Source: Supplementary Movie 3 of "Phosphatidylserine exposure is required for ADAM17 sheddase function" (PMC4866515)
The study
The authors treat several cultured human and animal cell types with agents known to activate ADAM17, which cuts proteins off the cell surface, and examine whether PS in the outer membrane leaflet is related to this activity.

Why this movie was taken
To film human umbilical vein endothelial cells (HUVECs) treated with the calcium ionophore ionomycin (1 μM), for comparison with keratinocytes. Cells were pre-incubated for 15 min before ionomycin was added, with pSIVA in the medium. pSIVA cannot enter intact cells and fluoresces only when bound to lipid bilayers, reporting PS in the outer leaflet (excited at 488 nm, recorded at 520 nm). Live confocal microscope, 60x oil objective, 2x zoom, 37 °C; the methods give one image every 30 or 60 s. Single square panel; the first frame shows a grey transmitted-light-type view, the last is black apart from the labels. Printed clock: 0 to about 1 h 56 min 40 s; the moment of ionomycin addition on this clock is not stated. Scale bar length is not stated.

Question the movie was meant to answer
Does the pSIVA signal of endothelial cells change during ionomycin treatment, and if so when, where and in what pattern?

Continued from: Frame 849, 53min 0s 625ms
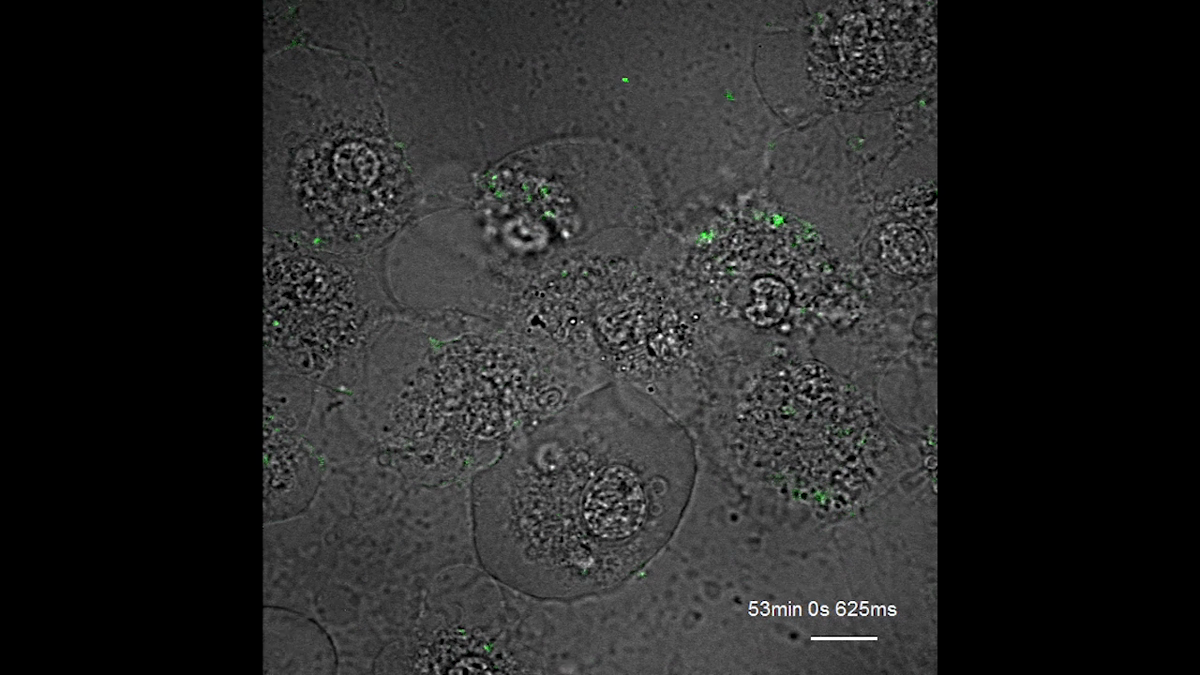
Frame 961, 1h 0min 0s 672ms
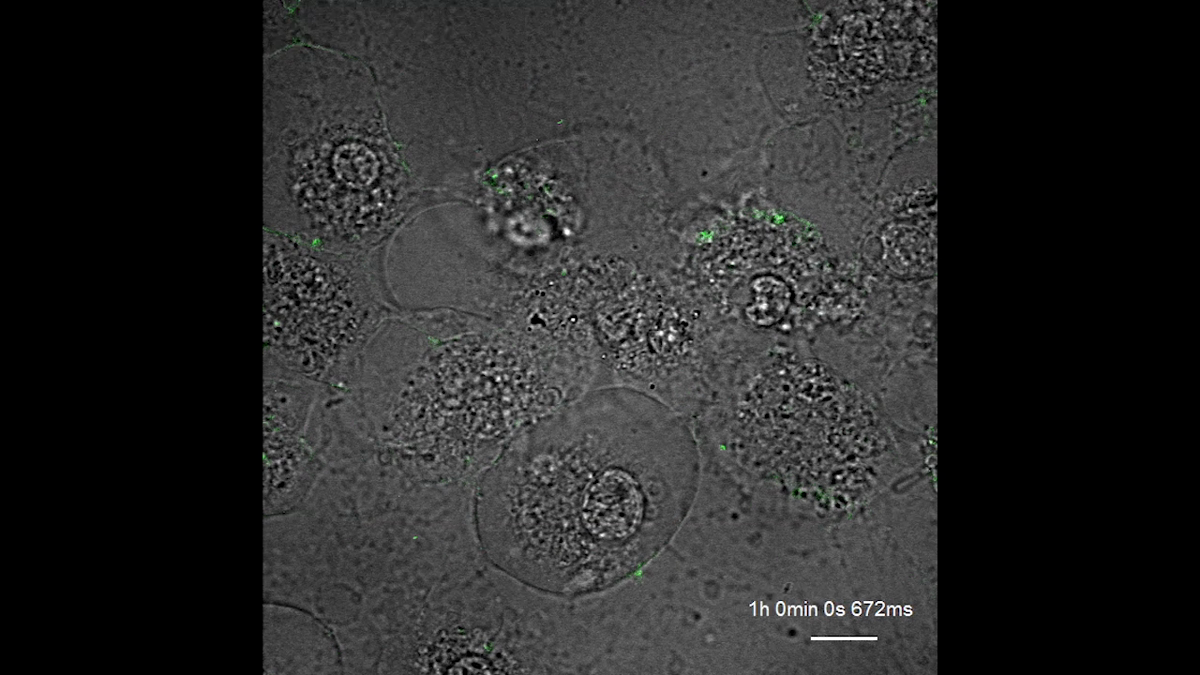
The large lower endothelial cell is rounding into a freer, balloon-like dome while PS exposure builds at one site on its edge. Its upper point, where it met the central cell, blunts by about 56.5 minutes and becomes a smooth arc by 60, probably because a residual adhesion or cortical tether gave way and internal pressure evened out the membrane. The vacuole-like rings beside its nucleus become fainter after about 58.5 minutes, so they may have collapsed, fused or left focus. A pale, mobile body wanders among the organelles and lies just inside the lower margin by about 58 to 60 minutes, so the interior is fluid enough for large inclusions to drift.

The pSIVA spot on this cell's lower margin strengthens in place about fourfold between 53 and 60 minutes, suggesting local PS exposure or a captured vesicle. Most of the dome remains unlabelled. The fine pSIVA lines on the left-hand cells' margins persist without clear gain, a pattern that fits membrane labelling better than debris. Older clusters on the upper-left-centre and lower-right cells keep dimming, so field-wide signal still falls. Loss and new binding therefore run side by side, and bleaching alone cannot describe the whole sheet.

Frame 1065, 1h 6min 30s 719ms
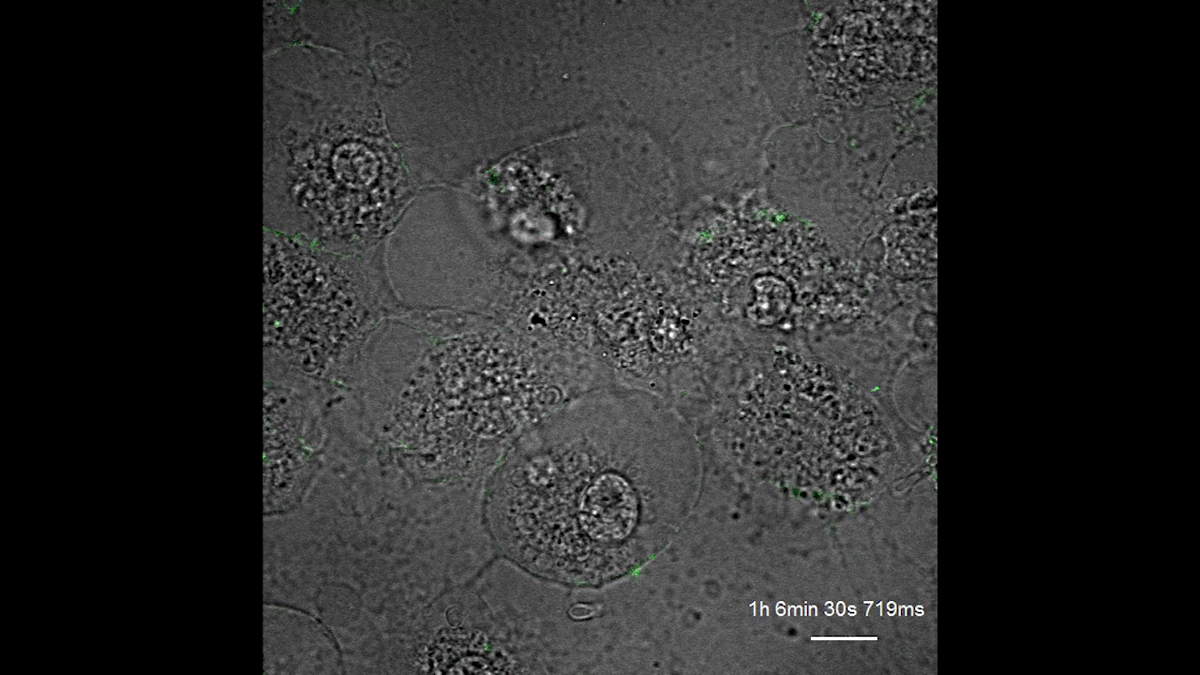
The large lower endothelial cell is now exposing PS along stretches of its dome membrane. The pSIVA spot on its lower margin stays in place and extends into a fine line along the edge by 62 to 64 minutes, while fainter segments appear on the left margin. Growth along the contour favours local PS exposure over a captured vesicle. Older clusters on the right-centre and upper-left-centre cells keep dimming, although bright passing particles show that usable probe remains; field-wide signal now sits at its lowest level since early in the response, about an eighth of its peak.

The same cell also remodels its edge. The pale body just inside the lower margin moves to the membrane, straddles it at 61.5 minutes and lies outside by 62, as a compact, pSIVA-negative body. It turns and changes outline but stays close to the margin, so it was probably carried into a small bleb too thin to resolve well, or is held by a tether. The lower-left margin is drawn to a point by a strand toward the bottom cell, suggesting residual adhesion under tension. A vacuole-like cluster is still visible among the organelles, so the earlier fading was probably at least partly defocus.

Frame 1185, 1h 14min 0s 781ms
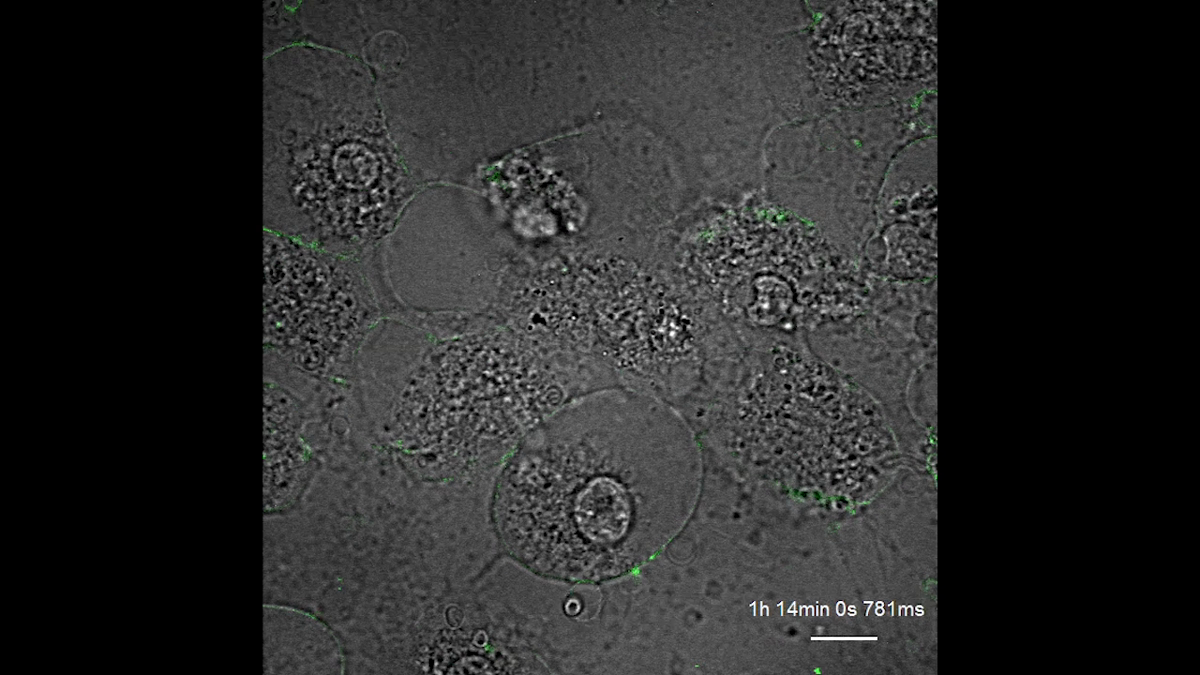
The endothelial cells are moving from isolated PS patches to exposure along long stretches of plasma membrane, now including blebs that were unlabelled before. Fine pSIVA lines strengthen gradually, most clearly after about 1 h 11 min, on the domes of the upper-left and right-edge cells, the left-hand cells' margins and both sides of the large lower cell, and field-wide signal roughly doubles. Many cells brighten together, so failing flippases or wider scrambling seem likelier than captured vesicles, although slow probe binding could contribute. The upper-left-centre cell's big bleb stays mostly unlabelled. No interior fills with pSIVA, so its access to organelle membranes is still not evident.

The lower-right cell's dimmed lower margin becomes a continuous band again, so bleaching did not end detection there; fresh binding or refocusing could explain it. A membrane loop beside this cell reorganises by 1 h 10 min into a thin bridge toward its right-hand neighbour. The large lower cell narrows slightly on its left side, yet its lower-left strand and the point it pulls out persist, so that anchorage still holds. Thin, clear blebs form along its lower margin from about 1 h 8 min. By 1 h 11 min one of them visibly encloses the expelled body, with a few pSIVA specks on its membrane, so the body is trapped inside a bleb and has not been shed.

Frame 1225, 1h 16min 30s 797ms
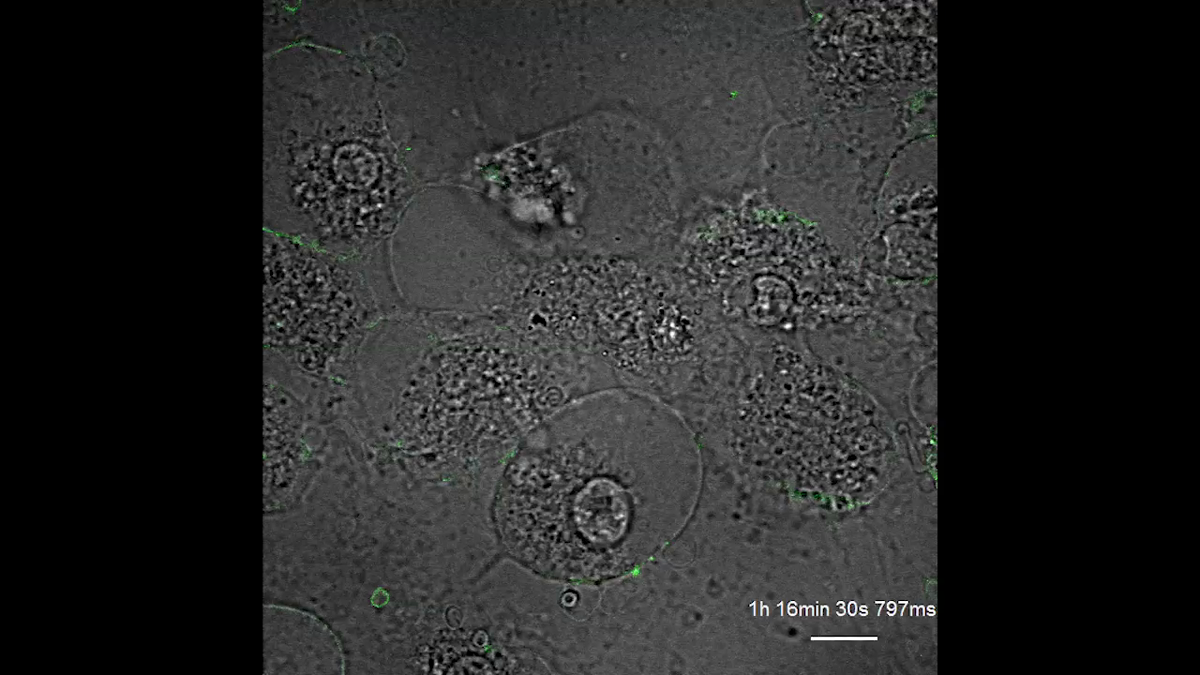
The endothelial cells have paused at partial PS exposure: pSIVA still outlines stretches of their plasma membrane, but field-wide signal stays level from 1 h 14 min to 1 h 16 min. The fainter, more broken lines in the very last image come with a loss of fine detail across the whole picture, a momentary recording effect, so they are not PS retrieval. The cell interiors remain free of broad labelling.

Loose membrane moves more than the cells do. The body trapped in the bleb below the large lower cell alternates between elongated and round profiles, so it is probably flattened and tumbles freely in the bleb's fluid; its round shape earlier was probably one orientation. The thin bleb around it carries only sparse pSIVA. The strand beside the lower-right cell folds into a narrow loop, perhaps after losing tension or an attachment. A small unlabelled vesicle appears under the upper-left-centre cell's organelles from 1 h 15 min and stays there, perhaps a new bud. The pSIVA-positive ring near the bottom-left cell at the end is probably a drifting PS-bearing vesicle.

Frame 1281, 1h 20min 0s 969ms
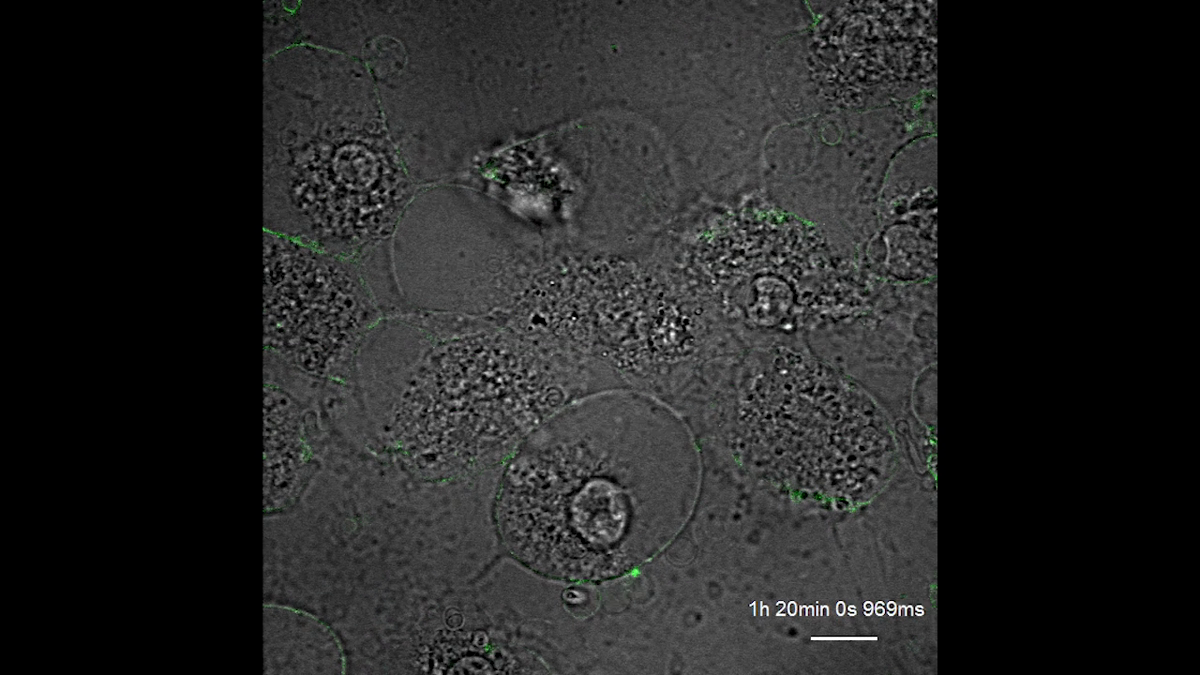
The endothelial cells still carry PS along long stretches of plasma membrane, and exposure is edging up again. Field-wide pSIVA signal is back at its earlier level by 1 h 17.5 min and gains only a few per cent by 1 h 20 min, with no sudden rise. The small increases are on the left-hand cells' margins, around the left-centre cell's bleb, on the right-edge cell and on the lower-right cell's right margin. A speck on the central cell persists from 1 h 17.5 min, and a short segment strengthens near the base of the upper-left-centre cell's big bleb, most of which remains unlabelled. Slow gain at many places fits a gradual loss of asymmetry better than renewed activity in one cell.

The thin, clear blebs beside the bright pSIVA spot on the large lower cell keep changing outline, probably where the membrane is weakly anchored. They remain largely pSIVA-negative, while the neighbouring bleb that holds the tumbling body now shows a faint pSIVA outline, so even adjacent blebs differ in accessible PS. The small vesicle under the upper-left-centre cell did not stay put; it shifts and is lost, so it may have detached.

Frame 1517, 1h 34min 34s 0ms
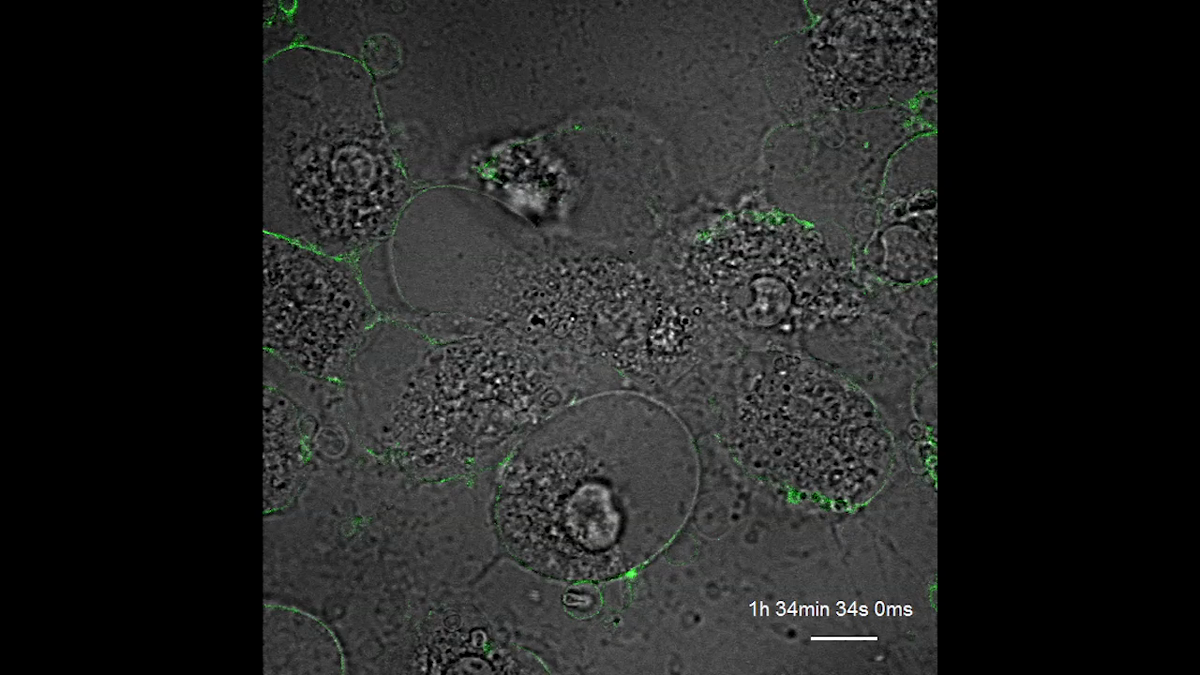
The endothelial cells keep adding accessible PS along their plasma membranes: field-wide pSIVA signal more than doubles over these 14 minutes. Lines strengthen steadily on the left-hand cells' shared borders, the right-edge cell's dome, the left-centre cell's lower margin and the large lower cell. This fits sustained loss of lipid asymmetry, although continued probe binding could contribute. The large smooth blebs beside the upper-left-centre cell remain mostly unlabelled and cell interiors do not fill, so exposure is still selective and pSIVA shows no broad entry.

Small blebs on the large lower cell now gain signal after forming without it. The thin blebs beside its bright spot become labelled from about 1 h 22 min, and the bleb that holds the tumbling body, only faintly outlined before, becomes a nearly continuous pSIVA-positive ring by about 1 h 24 min. Bleb membrane can evidently lose its asymmetry, or fill with probe-accessible PS, many minutes after it has separated from the cortex. This cell's nucleus becomes more irregular from about 1 h 27 min, probably through further deformation, though focus may contribute.

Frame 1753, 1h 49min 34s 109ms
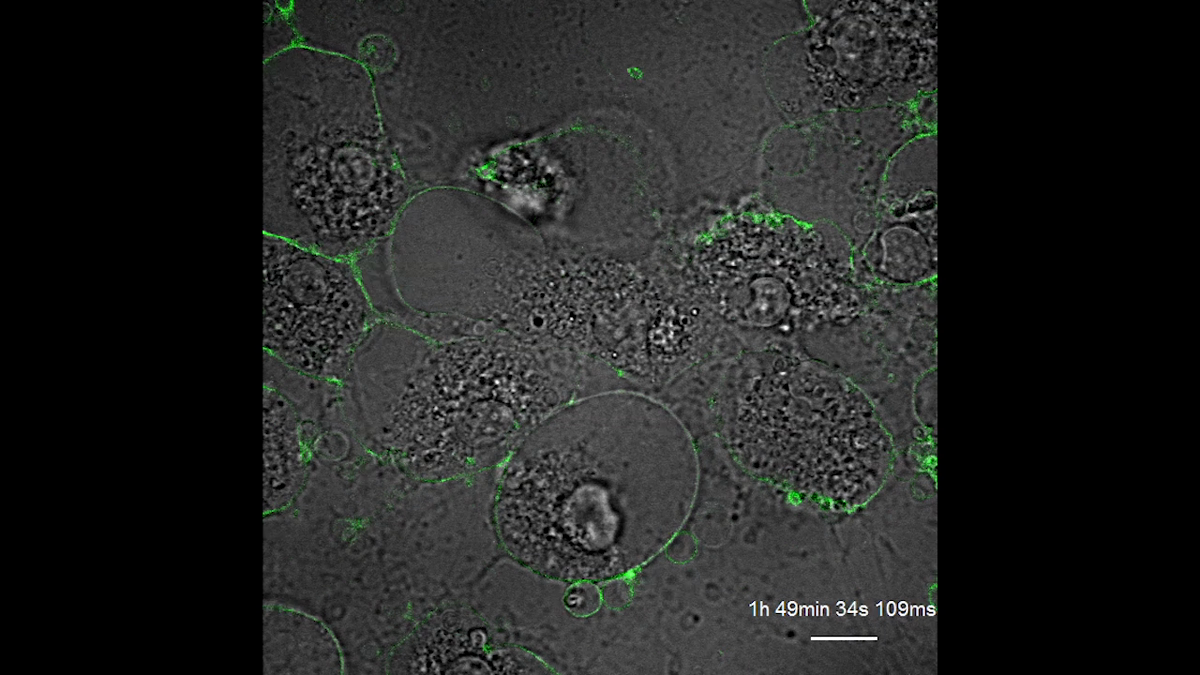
The endothelial cells have largely stopped changing shape, but their PS exposure keeps climbing: field-wide pSIVA signal almost doubles in these 15 minutes and has passed the level of the early patches since about 1 h 37 min. It also reaches plasma membrane that had resisted it. The upper-left-centre cell's large smooth blebs, mostly unlabelled until now, gain faint, broken pSIVA lines: one along the dome beyond its organelles, clearest after about 1 h 47 min, and one along parts of the other bleb's rim. Existing lines strengthen on the left-hand, right-edge, bottom and lower-right cells. Asymmetry is therefore probably failing almost everywhere, perhaps as ATP for flippases runs down, though gradual probe binding may add to it.

Small blebs on the large lower cell's margin brighten into nearly complete rings, including the one holding the trapped body, which looks more compact from about 1 h 42 min, perhaps by turning or folding. A faint, unlabelled vesicle close by shows that selectivity persists. The large lower cell hardly expands, so its swelling has probably neared balance. Cell interiors still do not fill with pSIVA, so gross rupture remains unsupported.

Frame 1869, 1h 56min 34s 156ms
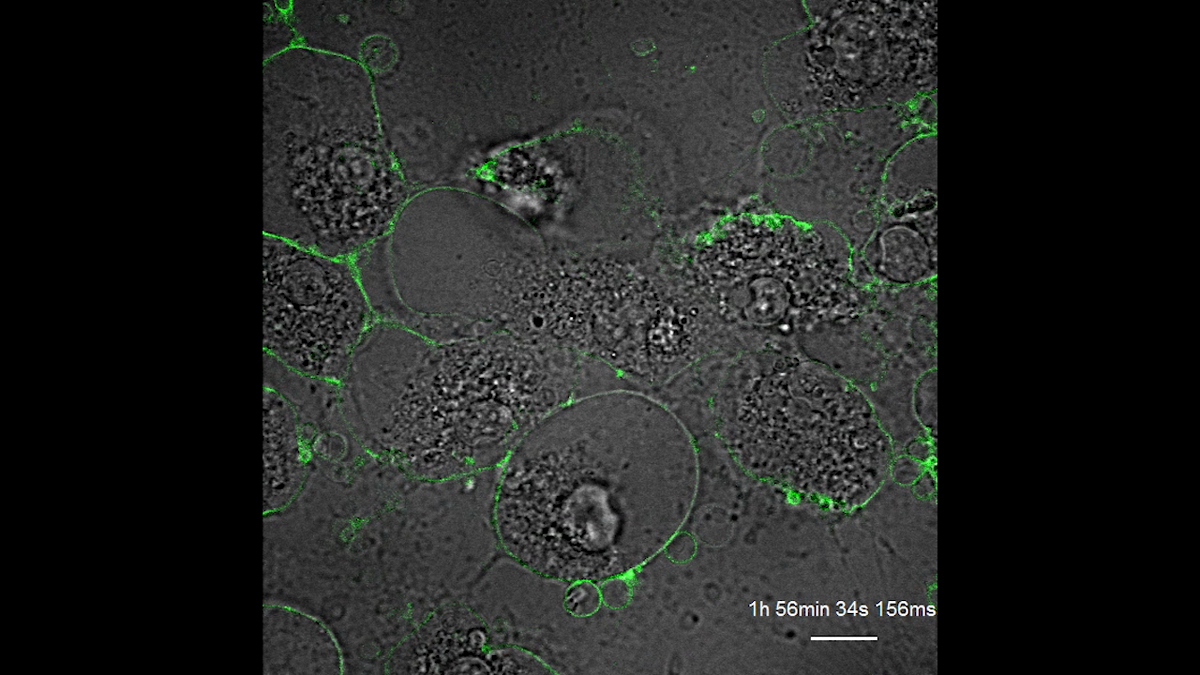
The endothelial cells have settled into a nearly static, swollen state, yet PS exposure is still rising steeply. Field-wide pSIVA signal grows by about two-fifths in these seven minutes, faster per minute than at any time since the first patches formed, and no plateau is reached. Nearly every outlined cell contributes: the left-hand and left-centre cells' margins, the right-centre cell's upper edge, the lower-right cell and the small blebs beneath the large lower cell, where the trapped body keeps turning. Small rounded blebs or vesicles between the lower-right cell and the right edge become distinct pSIVA-positive rings by about 1 h 51.5 min and persist. Nuclei, organelles and large domes barely move, so motility has largely ceased and swelling forces are near balance. Membrane asymmetry is thus failing in cells that no longer change shape.

The upper-left-centre cell's blebs keep only thin, broken lines, though these strengthen too, and the larger pale vesicle beside the large lower cell stays essentially unlabelled, so asymmetry has not failed everywhere. A bright particle near that cell at about 1 h 56 min is probably passing debris.

Across the movie, PS exposure began as patches during contraction, faded, then returned as outlines of cells and blebs that now carry about twice the signal of the early patches. Interiors never fill with pSIVA, so gross rupture remains unsupported, though smaller leaks cannot be excluded.

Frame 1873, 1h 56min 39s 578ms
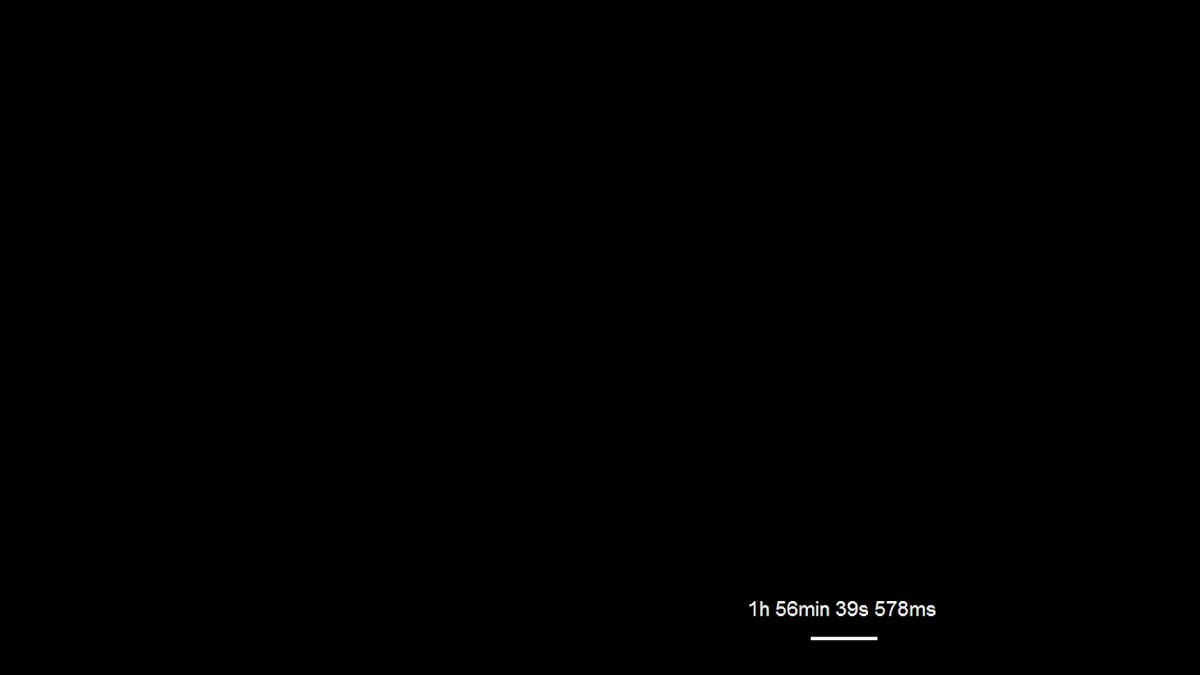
The endothelial cells cannot be followed over these last five seconds, because the frame holds no image. The transmitted-light view and the pSIVA signal vanish together, which no lysis, detachment or PS retrieval could do across a whole sheet in that time, so this is the end of the recording and not a cell response.

The last readable state is therefore the one at 1 h 56 min 34 s: swollen, still adherent cells with PS accessible along much of their plasma membrane, strongest at a few marginal clusters and weak on some large blebs. Exposure had not reached a plateau by then, and whether the cells would later recover or rupture remains open. The movie also does not measure ADAM17, so it shows when and where PS becomes accessible but cannot by itself link that exposure to protein shedding.

